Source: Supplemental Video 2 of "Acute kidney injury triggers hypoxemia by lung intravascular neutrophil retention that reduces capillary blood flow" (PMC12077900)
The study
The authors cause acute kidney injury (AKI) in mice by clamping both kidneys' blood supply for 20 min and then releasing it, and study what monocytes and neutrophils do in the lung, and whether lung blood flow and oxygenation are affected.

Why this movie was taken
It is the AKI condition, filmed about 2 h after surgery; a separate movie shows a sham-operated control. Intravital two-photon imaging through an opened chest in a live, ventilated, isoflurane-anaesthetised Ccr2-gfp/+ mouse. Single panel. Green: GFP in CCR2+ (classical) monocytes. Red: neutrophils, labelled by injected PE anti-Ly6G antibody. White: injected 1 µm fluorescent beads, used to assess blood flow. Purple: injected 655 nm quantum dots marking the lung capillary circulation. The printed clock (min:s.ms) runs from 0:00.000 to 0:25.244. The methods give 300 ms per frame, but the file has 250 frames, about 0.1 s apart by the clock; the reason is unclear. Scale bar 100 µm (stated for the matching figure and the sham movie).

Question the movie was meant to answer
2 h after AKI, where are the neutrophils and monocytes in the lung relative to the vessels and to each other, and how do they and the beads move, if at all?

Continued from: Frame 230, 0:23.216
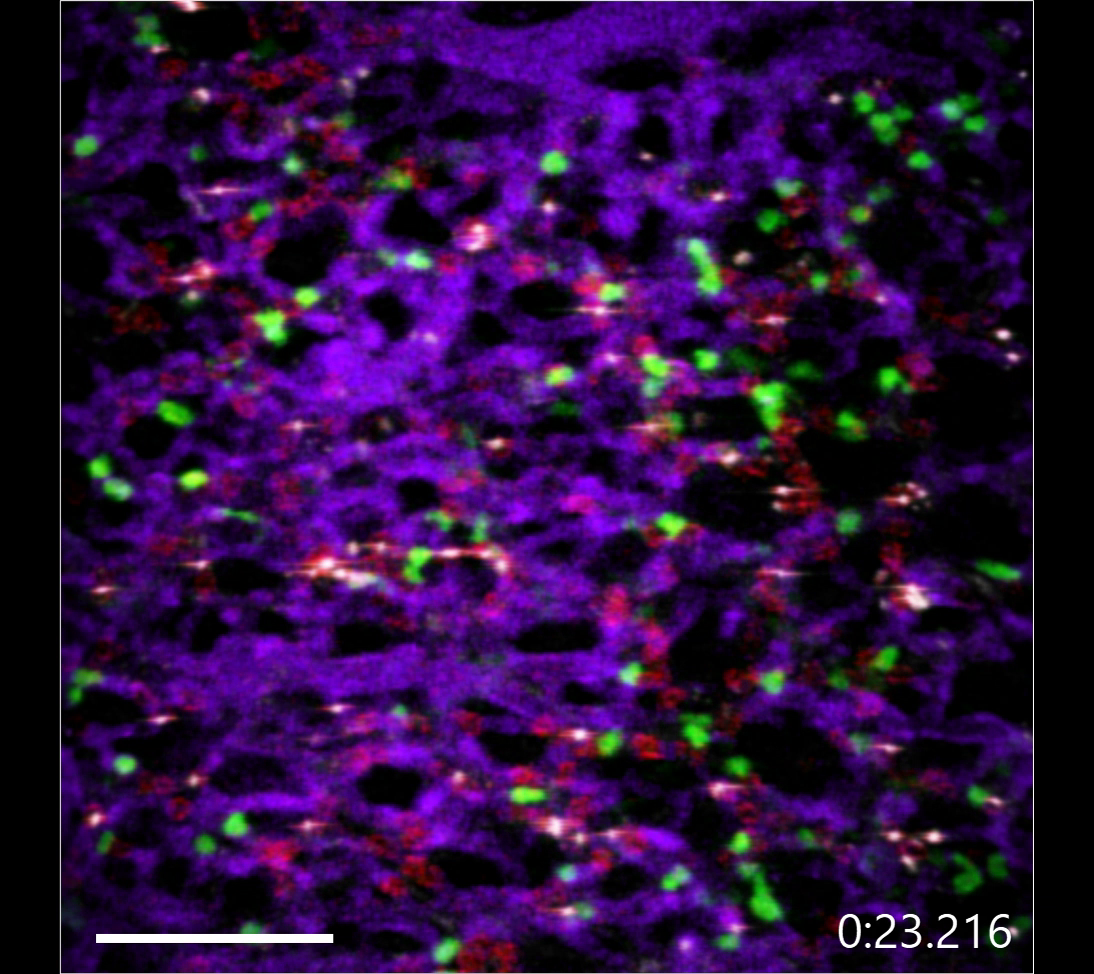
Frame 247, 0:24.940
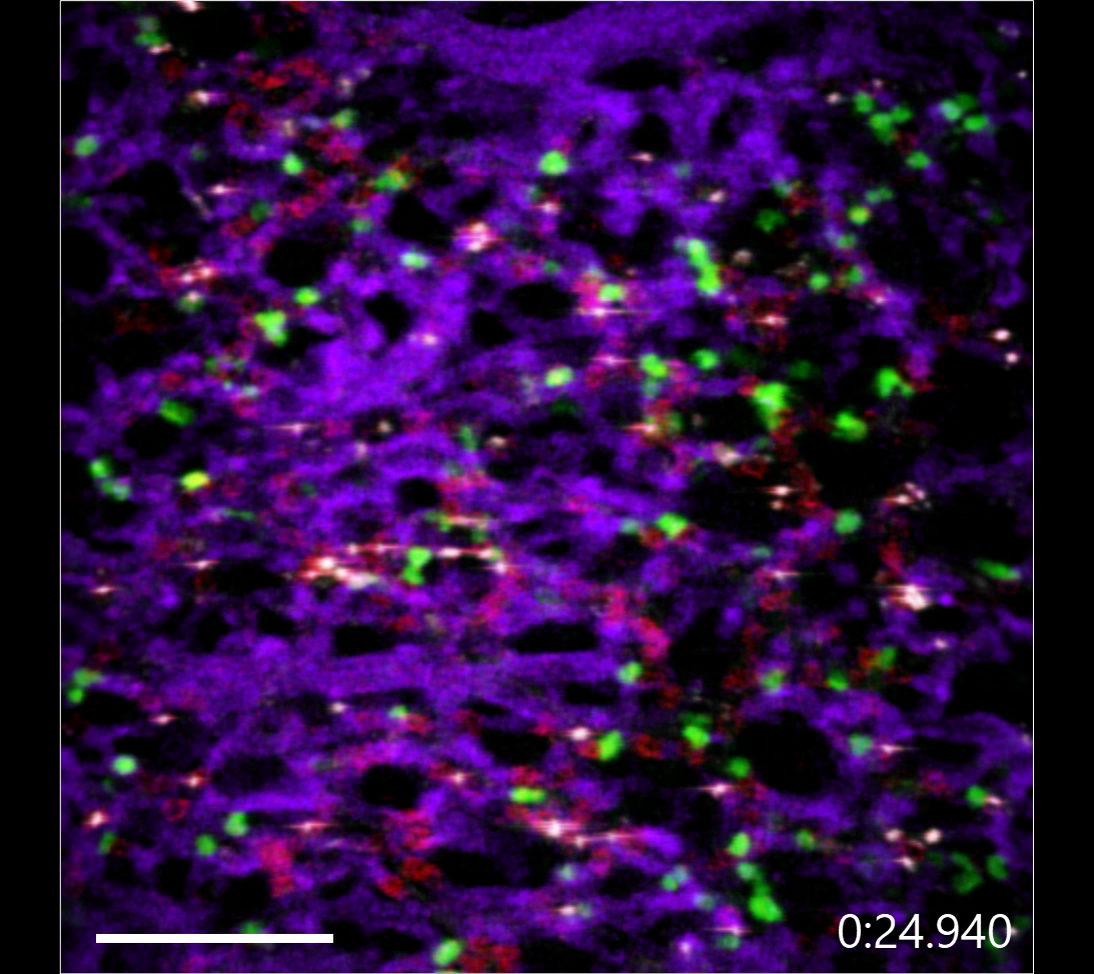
The capillary bed lets the leading monocyte squeeze on along an alveolar wall while its follower stays put. From about 0:23.4 the paler monocyte leaves the other's side and rounds the adjacent air space, going about 20 µm in 1 s, and from 0:24.433 it holds at its new site. That is slower than the earlier hops but far too fast for crawling, so blood pressure is probably pushing it through a narrow lumen.

A bead probably travels toward the central row as well. A bead-like signal appears in a capillary above the row's left end at 0:23.317 and rests there for nearly a second. It moves at 0:24.230, streaks along the upper side of the row and stops beside a faint monocyte at 0:24.636, about 40 µm on. By 0:24.940 it is already drawn out toward the second faint monocyte. The row beside it holds its beads, neutrophils and bent monocyte for nearly 25 s. This segment therefore combines persistent retention with an open passage alongside.

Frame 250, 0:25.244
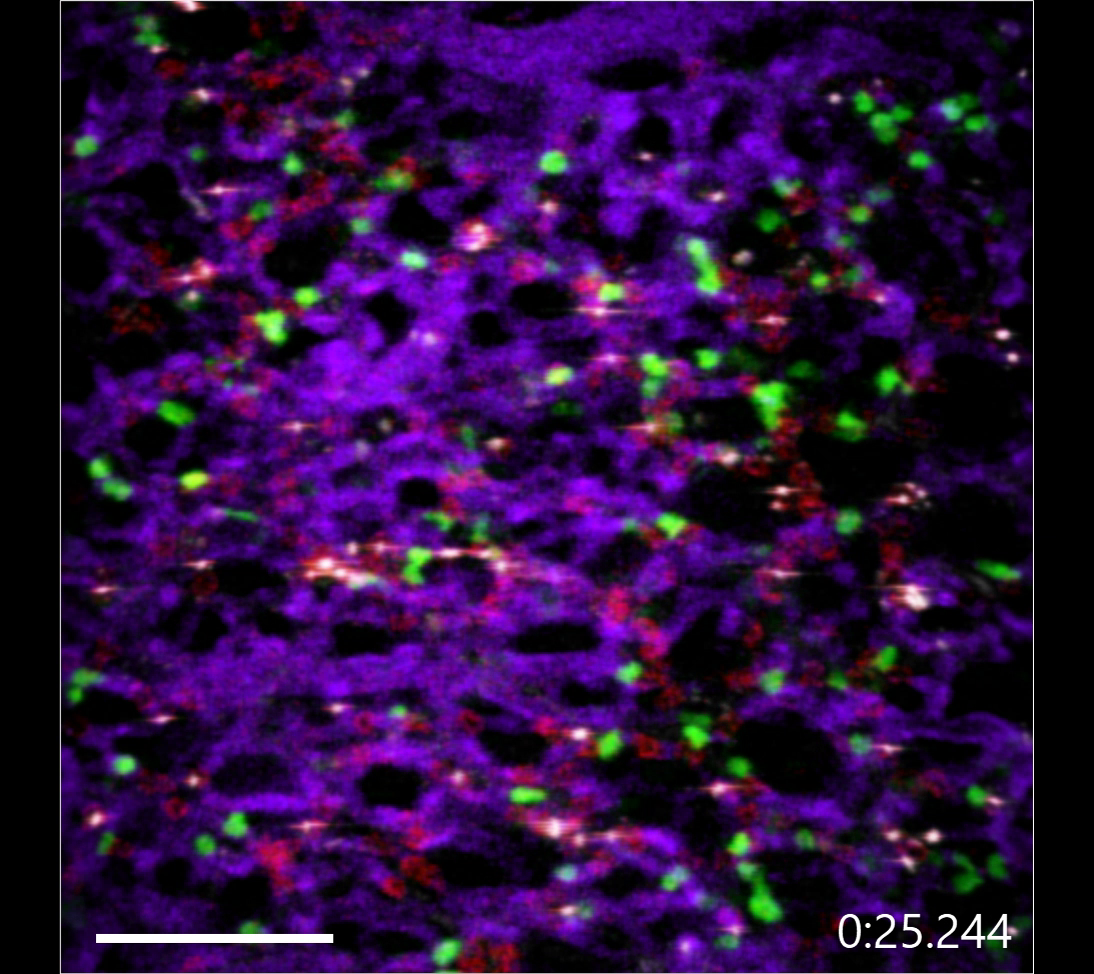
The capillary bed passes the bead-like signal on, so it paused above the central row for only a fraction of a second. It streaks away from the first faint monocyte at 0:24.940, reaches the second at 0:25.041, leaves only weak streaks beyond it at 0:25.142 and is gone at 0:25.244, while both monocytes stay. This ordered path along the row fits a bead carried by blood better than a loss of focus.

The row itself keeps its beads, neutrophils and bent monocyte to the end, about 25 s. Over the whole recording, about nine in ten monocytes and beads are still at their starting sites, often close together in narrow capillaries between alveoli, and most neutrophils are too. A minority of monocytes and neutrophils, and probably some beads, pass nearby in brief hops. A few are released after long arrest. That fits patchy, partly reversible obstruction in a still-perfused lung, but cause and adhesion remain untested here.

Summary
Lung capillaries force leukocytes to deform as they pass, so this bed both conducts blood and holds cells. In this movie it did mostly the second. From 0:00.000 to 0:25.244, about nine in ten monocytes and beads, and most neutrophils, kept their sites in the walls between alveoli, often close together. A central row of neutrophils and beads with a bent monocyte stayed intact throughout.

A minority moved in hops too fast for crawling, so blood flow probably pushed them. Monocytes were followed along an alveolar wall (0:01.9-0:03.2), up a plasma-rich stretch left of centre (0:06.589-0:08.009, 0:18.451-0:20.7) and around an air space (0:23.4-0:24.4). One monocyte held for 16 s left at 0:16.119 and probably lodged again 35 µm away. Neutrophils moved too (0:09.2, 0:13.990-0:14.396). A bead-like signal passed from a broad vessel into capillaries (0:05.981-0:07.4). Dim cells also pulsed about every 0.23 s at fixed sites as the lung moved through focus; that flicker is not travel. The pattern fits patchy, partly reversible retention in a still-perfused lung.

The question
Neutrophils and monocytes lie mainly in capillary-rich walls between alveoli, singly and in mixed clusters, with few in the broad vessels (0:00.000). Most cells and beads hold their sites for 25 s (compare 0:00.000, 0:10.137 and 0:25.244). Some of both leukocyte types hop, pause and leave, and a few bead-like signals cross broad vessels or run beside the held row (0:11.1-0:11.5, 0:24.230-0:25.142).

The sham movie, in a field of the same size, shows roughly two-thirds as many monocytes, about a fifth as many neutrophils and a tenth as many beads. Most cells and beads there also stay still. Stillness alone is thus not specific to AKI; the numbers held are what differ. One field per condition, possibly with different doses and settings, cannot establish the cause.

One optical plane cannot prove contact or show whether every cell is inside a vessel. Filled plasma does not measure flow. All speeds rest on the printed clock; if frames were really 300 ms apart, they would be about three times lower.

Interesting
1. Monocytes repeatedly pause and pass left of centre, near a neutrophil-bead cluster that stays, and two queued there from 0:20.073. This could be a narrow or sticky passage that slows monocytes without sealing. I am confident of the repetition, less of its cause. Faster volumetric imaging with adhesion blockade, or neutrophil depletion, would test it.

2. Beads much smaller than a capillary remain beside neutrophils, most clearly in the central row, while probable beads run past along the row's upper side. The held beads could be stalled behind cells, stuck to endothelium or already phagocytosed; an open lumen alongside makes a complete local stop of flow less likely. Injecting new beads of a second colour during imaging would test local flow, and high-resolution z-stacks would show whether beads are inside cells.

3. A few stationary monocytes, including one near the left edge, also carry signal in the Ly6G channel, and similar cells appear in the sham movie. They could overlap a neutrophil in depth or carry neutrophil material, but bleed-through or autofluorescence is equally plausible. My confidence is low. Single-label controls, z-stacks and imaging flow cytometry would separate these.

